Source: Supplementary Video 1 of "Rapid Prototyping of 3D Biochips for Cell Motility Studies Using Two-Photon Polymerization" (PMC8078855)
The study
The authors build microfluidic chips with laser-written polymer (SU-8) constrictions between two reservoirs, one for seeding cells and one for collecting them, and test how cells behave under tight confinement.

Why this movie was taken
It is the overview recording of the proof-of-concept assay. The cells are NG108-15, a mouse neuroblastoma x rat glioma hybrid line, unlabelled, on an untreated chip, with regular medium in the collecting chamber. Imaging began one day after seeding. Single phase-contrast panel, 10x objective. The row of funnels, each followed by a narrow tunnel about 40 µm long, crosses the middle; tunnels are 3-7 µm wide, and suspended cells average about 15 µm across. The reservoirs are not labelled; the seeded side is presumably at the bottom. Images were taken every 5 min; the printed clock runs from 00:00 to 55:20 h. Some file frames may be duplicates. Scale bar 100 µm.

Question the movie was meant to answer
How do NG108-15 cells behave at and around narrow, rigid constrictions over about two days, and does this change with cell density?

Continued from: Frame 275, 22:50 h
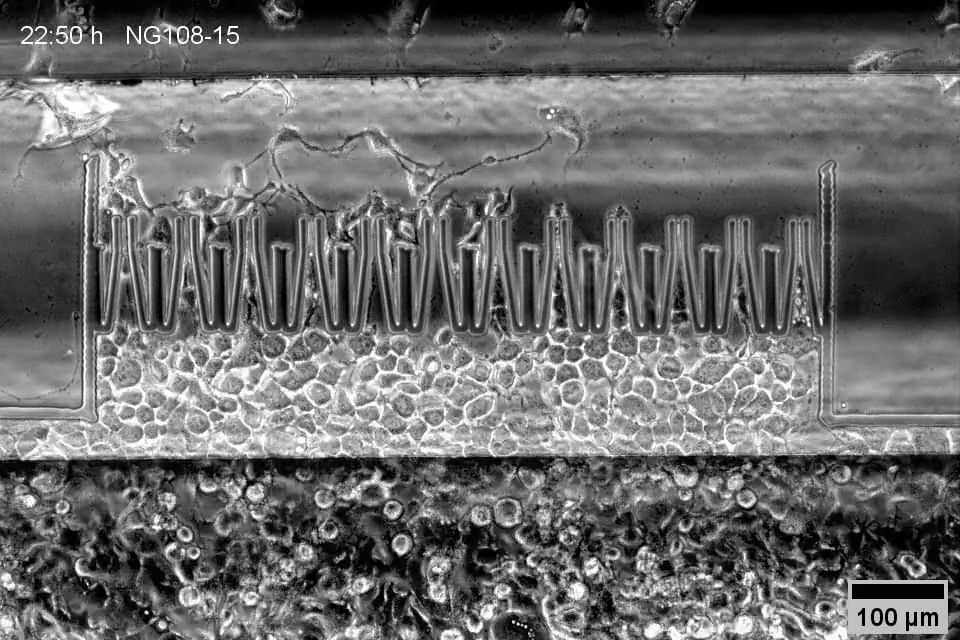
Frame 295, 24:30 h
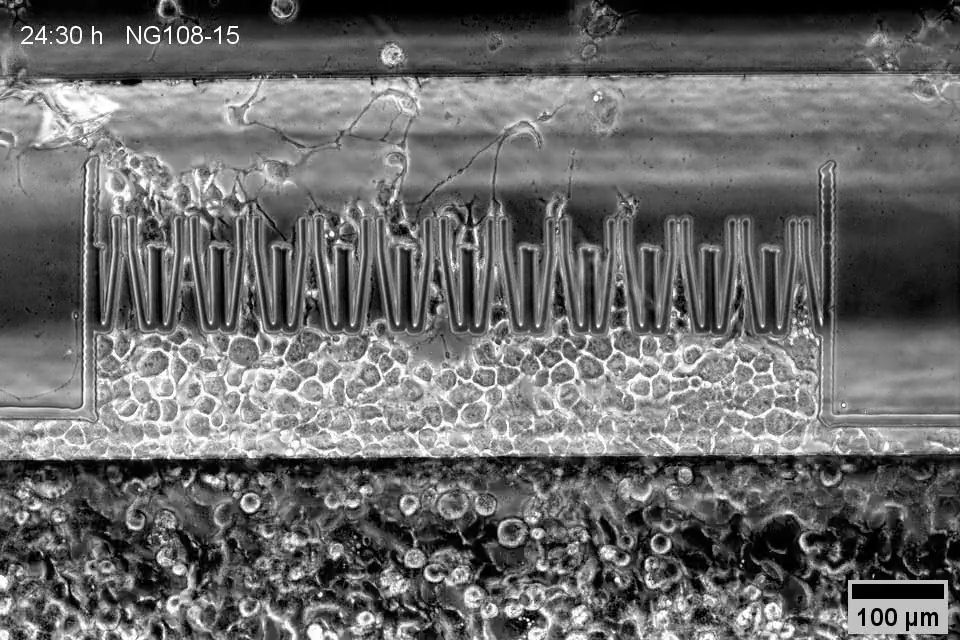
The NG108-15 cells keep leaving the exits, and new processes push out where bodies stay behind. At a mid-row exit, a cell elongates by 23:20, then fans into a crescent-shaped front by 24:00 and lies about 90 µm out at 24:30, still tethered to the exit, at roughly 1 µm/min. Polarised protrusion probably pulls it along while the rear lets go late. I cannot tell whether it had just crossed or came from the exit cluster.

At the next two exits, the granular caps extend again by 24:30, one as a thin spike and one as a forked process. Cap and process may therefore be alternating states of one leading end, so the earlier cap need not mean more cytoplasm had followed.

The granule-bearing explorer flattens into a faint disc, probably a pause in motility or early rounding. The first-exit group becomes more crowded.

In the sheet, a rounded cell shows a bar by 24:20, suggesting metaphase without clear daughters. Cells also retract below a mid-row funnel, opening a gap, so crowding there is reversible.

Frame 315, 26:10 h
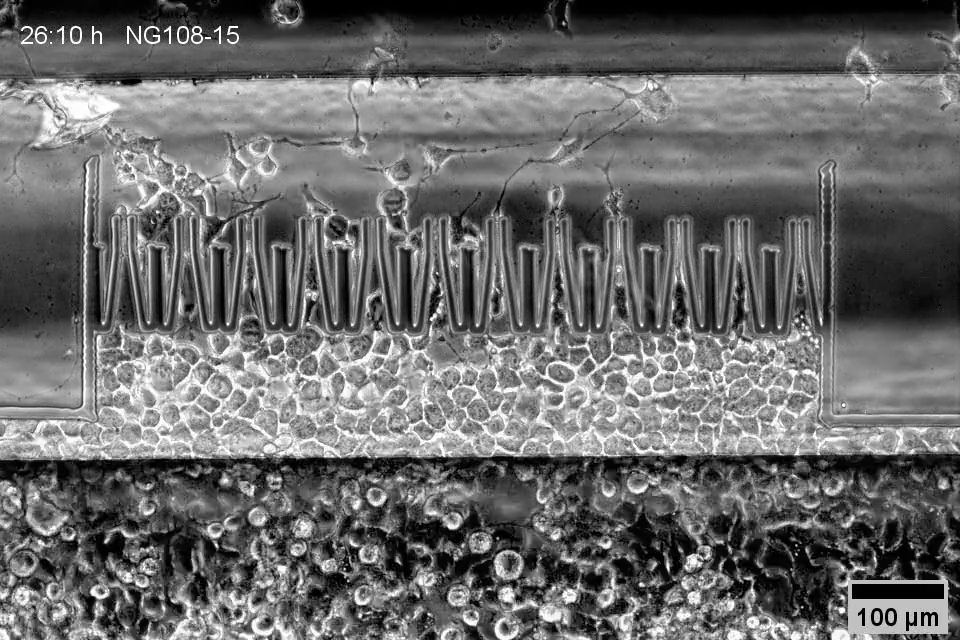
The NG108-15 cells outside the tunnels complete another division and form new contacts. A cell near the first exits rounds by 25:00 and shows a bar at 25:10, probably its metaphase plate. Two adjoining bodies replace it by 25:50, so plate to separated daughters takes about 40 min. Closer to the exits, other cells become dark discs by 26:10, one crossed by a bar; mitosis is likely there, but no daughters are visible yet.

The crescent-fronted cell narrows into a spindle, still tethered to its exit. The former disc re-polarises and crawls some 50 µm outward, favouring a pause over mitotic rounding. Long processes join the two by 26:10, probably through contact between exploratory protrusions; this does not show synapses.

One neighbouring tip retracts its spike into a small cap while the other extends a longer process, supporting alternation of one leading end without body passage.

The gap below the mid-row funnel shrinks as sheet cells spread and shift into it, but it does not close, so crowding at that entrance returns only in part. I can confirm no new complete crossing.

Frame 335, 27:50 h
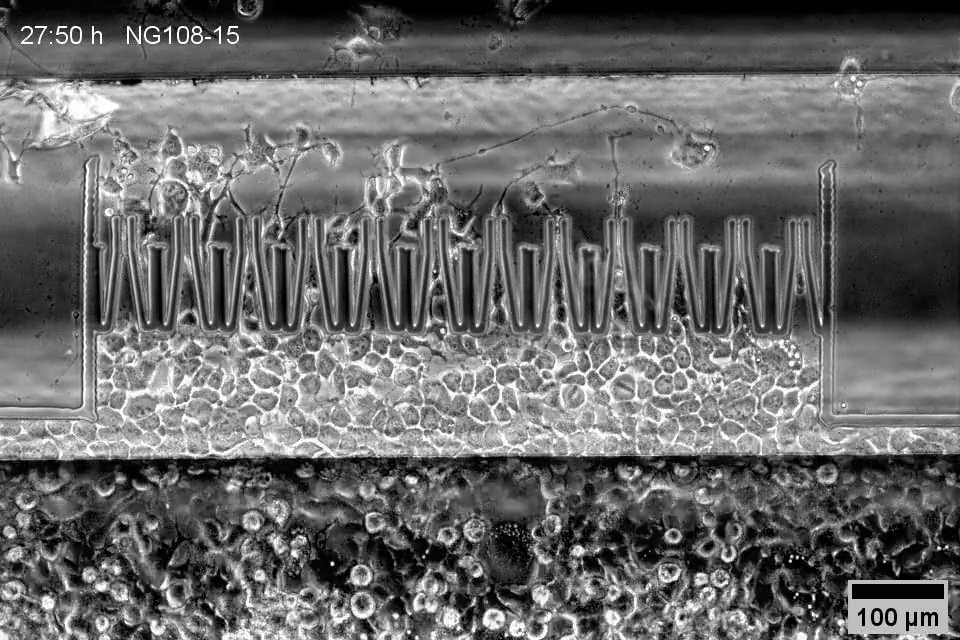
The NG108-15 cells are multiplying on both sides of the tunnels, and one division feeds a funnel. A cell at one mouth shows dark bars until 26:40, then two smaller bodies lie in line there by 27:00, one inside the taper. Cytokinesis probably placed that daughter there, without migration. Beyond the exits, the two dark discs, one barred at 26:10, each give way to paired bodies by about 27:10, confirming mitosis there.

The granule-bearing explorer curves back toward the row, covering some 60 µm at about 0.6 µm/min. A thread nearly 300 µm long joins it to the mid-row cluster, perhaps combining processes from several cells. At an exit, the forked process extends into a thread about 85 µm long while its neighbour's cap shrinks; neither body follows.

In the reservoir, a large sphere rimmed with granules becomes a wider, dark, flat patch between 26:50 and 27:00. Its granules stay within the patch and soon lie around its edge again, so the cell has probably attached and spread abruptly rather than burst. The sheet gap below the mid-row funnel persists.

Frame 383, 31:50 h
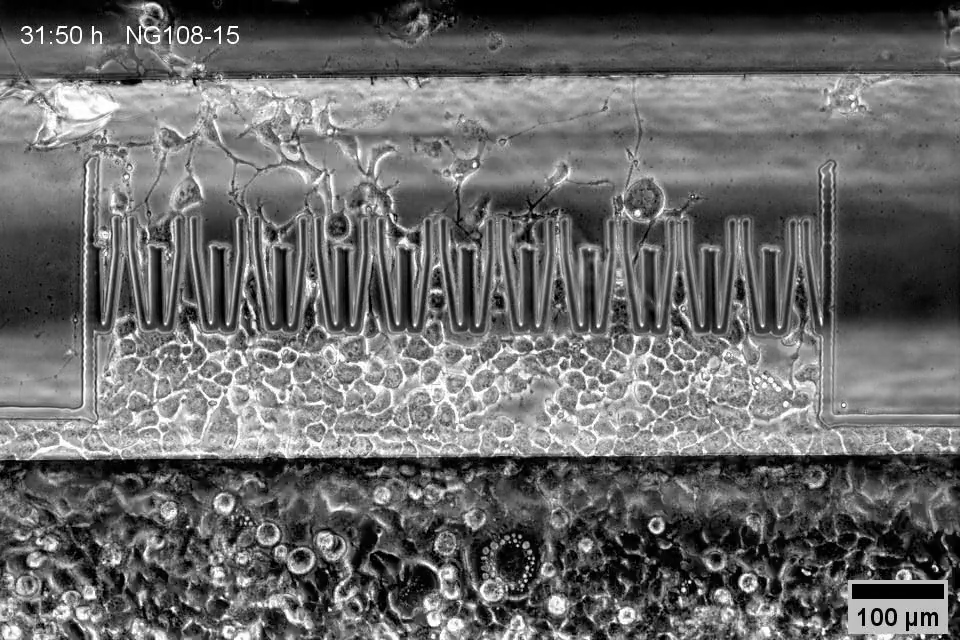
The NG108-15 cells outside keep dispersing, but the explorer completes a loop rather than leaving. It returns to the exits by about 29:50 and spreads there. By 31:50 a smooth disc about 40 µm wide sits at that spot, probably the explorer rounding for mitosis, though the exit's own cell is an alternative and no daughters are visible. Its connection to the mid-row cluster has broken up, leaving thread segments that probably remained anchored.

The first-exit group loosens into a branched network reaching the far edge. One member stays rounded at an exit from about 29:10 to 31:10, then becomes a teardrop without clear daughters, so rounding alone does not prove division.

In the reservoir, the dark patch persists and its granules enlarge into a ring of clear vesicles around the rim. It is a flattened, vacuolated cell, perhaps stressed. Sheet cells close one gap below a mid-row funnel after 30:30, while another opens deeper in the sheet, so crowding remains local and reversible. I confirm no new crossing.

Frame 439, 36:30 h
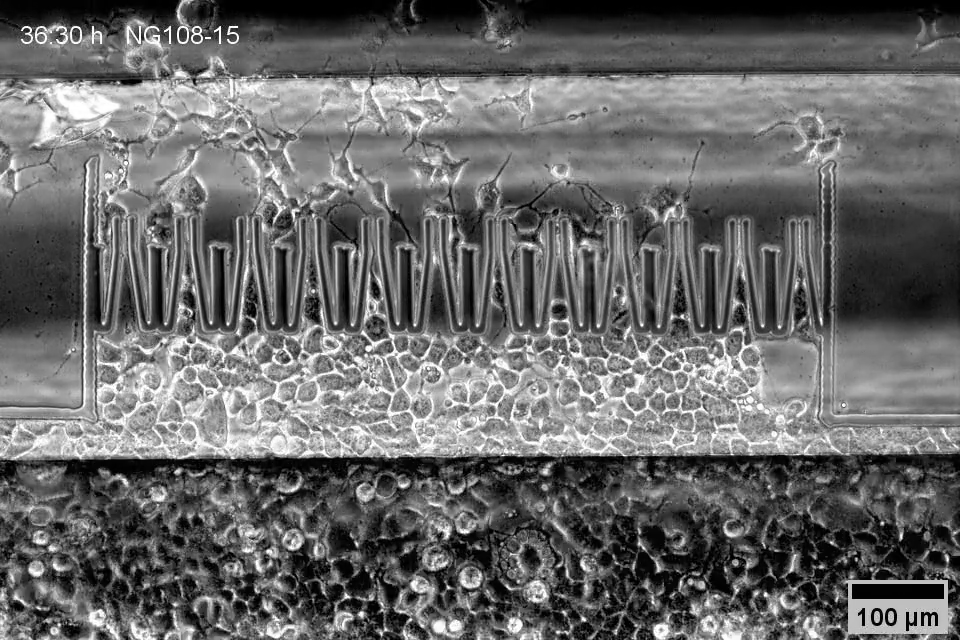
The NG108-15 sheet pulls away from its support at one end of the row, while cells keep dividing under confinement and outside. From about 33:10 the outermost sheet cells withdraw, and by 35:40 a bare corner about 65 µm wide lies in front of the last funnel. Its straight border suggests cohesive, contractile cells, though loss of the granule-laden cells there could contribute. Flattened reservoir cells instead close most dark gaps, probably by spreading and dividing; the granule-ringed cell persists.

In one mid-row funnel, a body crossed by bars at 35:40 retracts into the wide base and becomes two stacked bodies by 36:30, so division within the taper still occurs at high density. In another mouth, a rounded, dark-spotted cell appears by 34:10 and is unchanged at 36:30. That is too long for an ordinary mitosis, so it is arrested or merely wedged.

Outside, the large disc furrows at 32:40 and is two bodies by 32:50–33:00, which soon extend processes, so its rounding was mitotic. A cell crawling at the tip of the opposite side wall also forms two lobes by 35:40. Bright beads around sheet cells after 35:00 may be blebs or debris. I confirm no new crossing.

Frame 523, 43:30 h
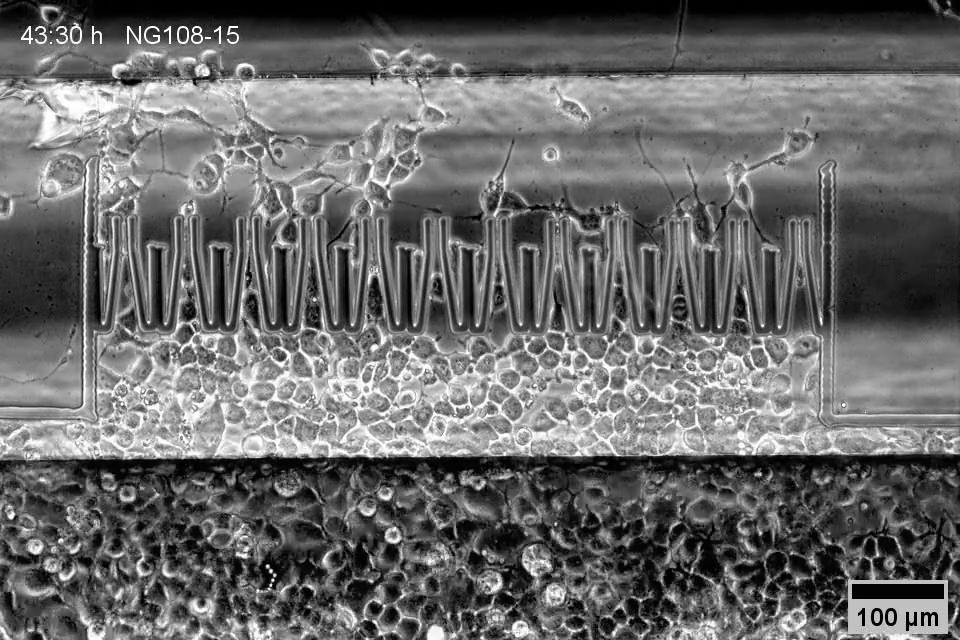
The NG108-15 sheet recovers its lost corner as its cells become less mobile. A thin cell enters the bare patch by 37:50 and others reach in, but roughly half of the patch stays open until about 39:50; cells then spread across nearly all of it by 41:10. The floor there plainly supports adhesion, so contraction or cell loss better explains the gap. In the last funnel above it, a cell withdraws its long process, rounds with a dark bar by 40:30 and has moved out to the mouth by 41:50, probably backing out for mitosis, though I cannot make out daughters.

In another funnel, the cell rounded at the mouth since 34:10 finally stretches up the taper after 42:10, pushing a bright bead about 25 µm deeper, so it was held or arrested rather than dividing. Some other bodies sit deep in their tapers behind gaps.

Outside, part of the mid-row network compacts into a polygonal patch, probably through division and cell–cell contact. The side-wall cluster leaves its tip and stretches back toward the exits, so cells can reach exits from outside. Two swollen cells about 40–50 µm wide persist for hours, unlike normal mitosis. The vacuolated reservoir cell contracts after 38:50, perhaps detaching or dying. I confirm no new crossing.

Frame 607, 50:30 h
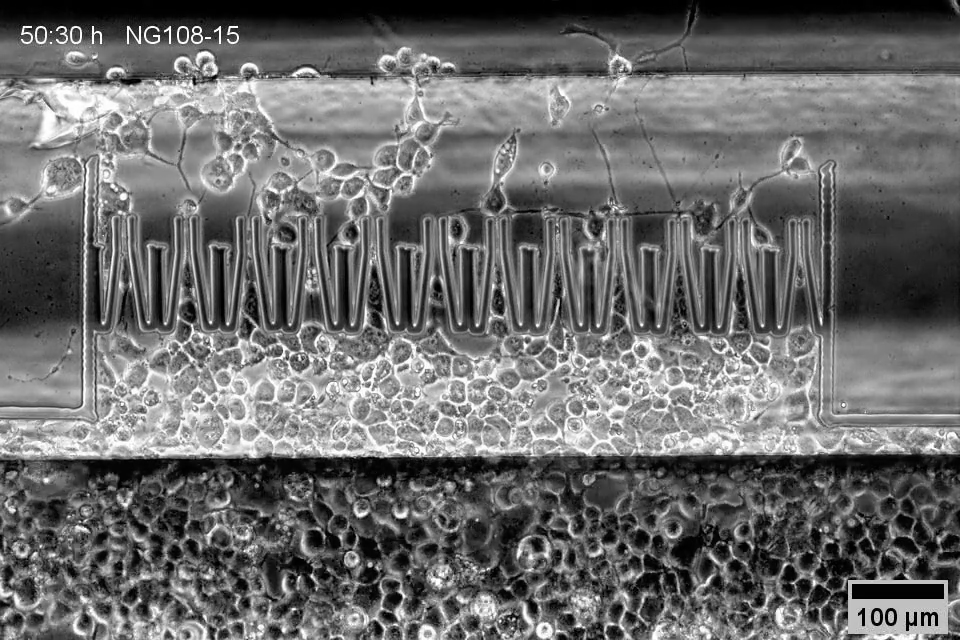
The NG108-15 cells are slowing down, yet some still divide and one funnel cell moves forward. The sheet and reservoir now change far less from hour to hour than on the first day, although the sheet was already nearly covered then; crowding could be jamming them, as in dense epithelia (PMC11378474), but ageing could also contribute.

In one funnel, a barred body at 43:30 becomes two stacked bodies by 44:30. In another, a dark body climbs the taper from about 45:00, its leading bead covering some 60 µm by 46:50, about 0.5 µm/min, while a thin tail stretches behind. By 47:00 the dark body is gone, a bead rests at the tunnel entrance and others stay lower in the taper. Dark, granular material already at the exit expands around 47:10. The body may have squeezed through, leaving a remnant, or collapsed; I cannot see it in the tunnel.

Outside, the tethered cell near the side wall rounds by 49:20 and becomes two by 50:30. The mid-row colony trades thin processes for compact, bulging bodies, while a cell at the far edge extends processes spanning roughly 150 µm.

The reservoir packs into a cobblestone layer, yet an arched gap persists below mid-row funnels, so high density does not ensure pressure at every entrance.

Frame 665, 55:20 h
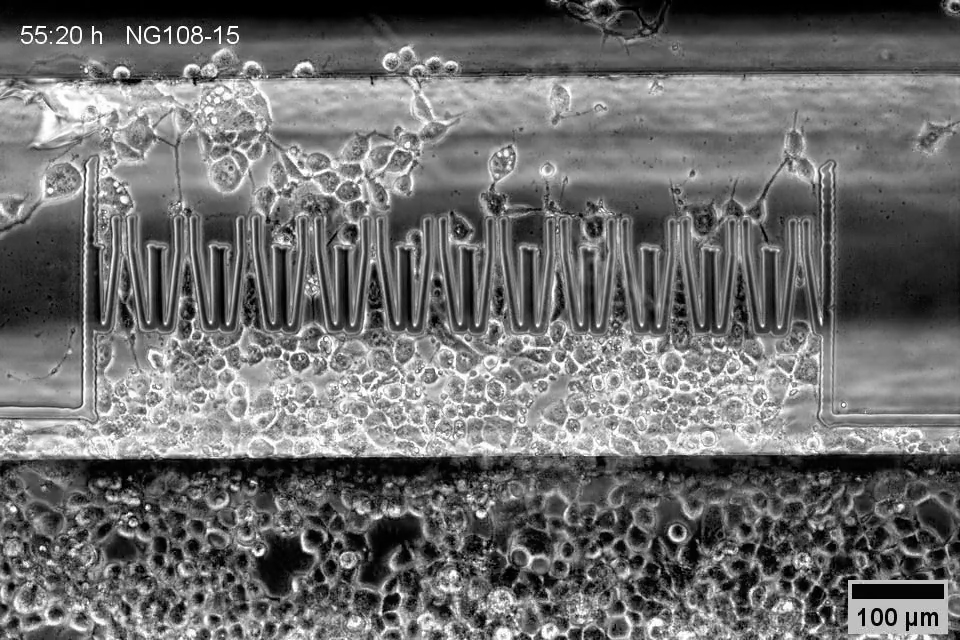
The NG108-15 cells end the recording crowded and slow, with local gaps still opening and closing but little net movement. The sheet and reservoir change less than half as much per hour as on the first day, and the colony beyond the mid-row exits barely shifts. Between 52:00 and 53:00 an elongated cell stretches diagonally across the arched gap below a mid-row funnel, and others occupy much of the space. In the reservoir, two holes in the cobblestone layer widen, one to over 50 µm, while bright granules and small round bodies accumulate, in the sheet as well. Contraction, detachment or death in a crowded, ageing culture could each contribute.

Outside, the far-edge cell moves some 50 µm farther out, and the long threads toward the exits disappear, probably retracted or broken. Another branched cell enters from beyond the side wall. The two probable daughters near that wall stay joined but extend processes, as expected after mitosis. By 55:20 the first-exit group contains a large, vacuolated mass, perhaps stressed or merged cells.

The beads left in the funnel taper enlarge in place, so they probably belong to a vacuolating cell or a remnant stuck there, whatever became of the body that had advanced. I confirm no new crossing.

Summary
NG108-15 cells spread, divide and explore on both sides of the constrictions, then slow as they crowd. At 00:00 they form a patchy sheet before the funnels, some already lie in tapers, and a few sit beyond the tunnels. Cells probe by pushing thin processes into a tunnel while the bulky body lags, presumably because the nucleus is hardest to deform. The best crossing evidence is at the third exit: a process emerges by about 10:20, the tunnel fills from 12:30, and a body swells out at 13:10–13:25. Another funnel cell climbs its taper and vanishes at 45:00–47:00, with uncertain fate. Cells outside wander at about 0.6–1 µm/min, reverse, trail tethers over 100 µm long and divide, first by 04:50. Divisions also occur in the sheet and repeatedly within funnels (about 07:30, 08:00, 10:10, 11:00, 12:10, 15:00, 36:30 and 44:30). The reservoir turns from clumps into a cobblestone layer by 50:30. Outside cells form branched networks by 20:10–27:50, then compact, nearly static colonies by 43:30–55:20, when swollen, vacuolated cells also appear. Occupation spreads from one end of the row to most exits.

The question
The movie answers this partly. Cells enter, retreat, divide and sometimes remain in the funnels, and they send processes through tunnels ahead of their bodies (10:20–13:25, 20:00–27:50). One passage is strongly supported, although its nucleus cannot be seen in the tunnel. Division outside and cells coming around the side walls (36:30–38:30, after 50:30) prevent outside numbers from measuring crossings. Cells sit over more exits as the movie runs, with little further gain after about 43:30. Hour-to-hour change in the sheet and reservoir falls to less than half its first-day level, most steeply between about 33:00 and 45:00, although the sheet was nearly covered within hours. Motility therefore declines as cells pack, as expected if crowding restrains movement. However, density, time and culture age rise together, and gaps at the entrances (24:30, 36:30, 50:30) show that crowding is local and reversible. An effect of density on passage is plausible but unproven.

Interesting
First, cells divide inside the tapers with daughters stacked along the funnel, so one starts nearer the tunnel; at 27:00 a mouth division puts a daughter into a taper, while other cells back out (05:10, 22:00, 41:50). Mitosis could thus move cells without migration. I am confident of the divisions, less of their effect. Histone and membrane reporters, with and without a cell-cycle block, would test this.

Second, a process can occupy an exit for about 8 h, alternating between cap and spike, without a visible body (20:00–27:50), whereas at the third exit a body follows within about 3 h. The nucleus may be the barrier, or the first cell may be growing a neurite rather than migrating. I am moderately sure of the delay, not its cause. Nuclear imaging, lamin A/C depletion and myosin inhibition could separate these.

Third, cells outside lose many long processes and nearly stop as they cluster, while a few become swollen and vacuolated. Contact may suppress process growth and movement, but ageing medium could contribute; confidence in the cause is low. Medium renewal, controlled replating at different densities, and death, lysosome and neurite markers would distinguish these.

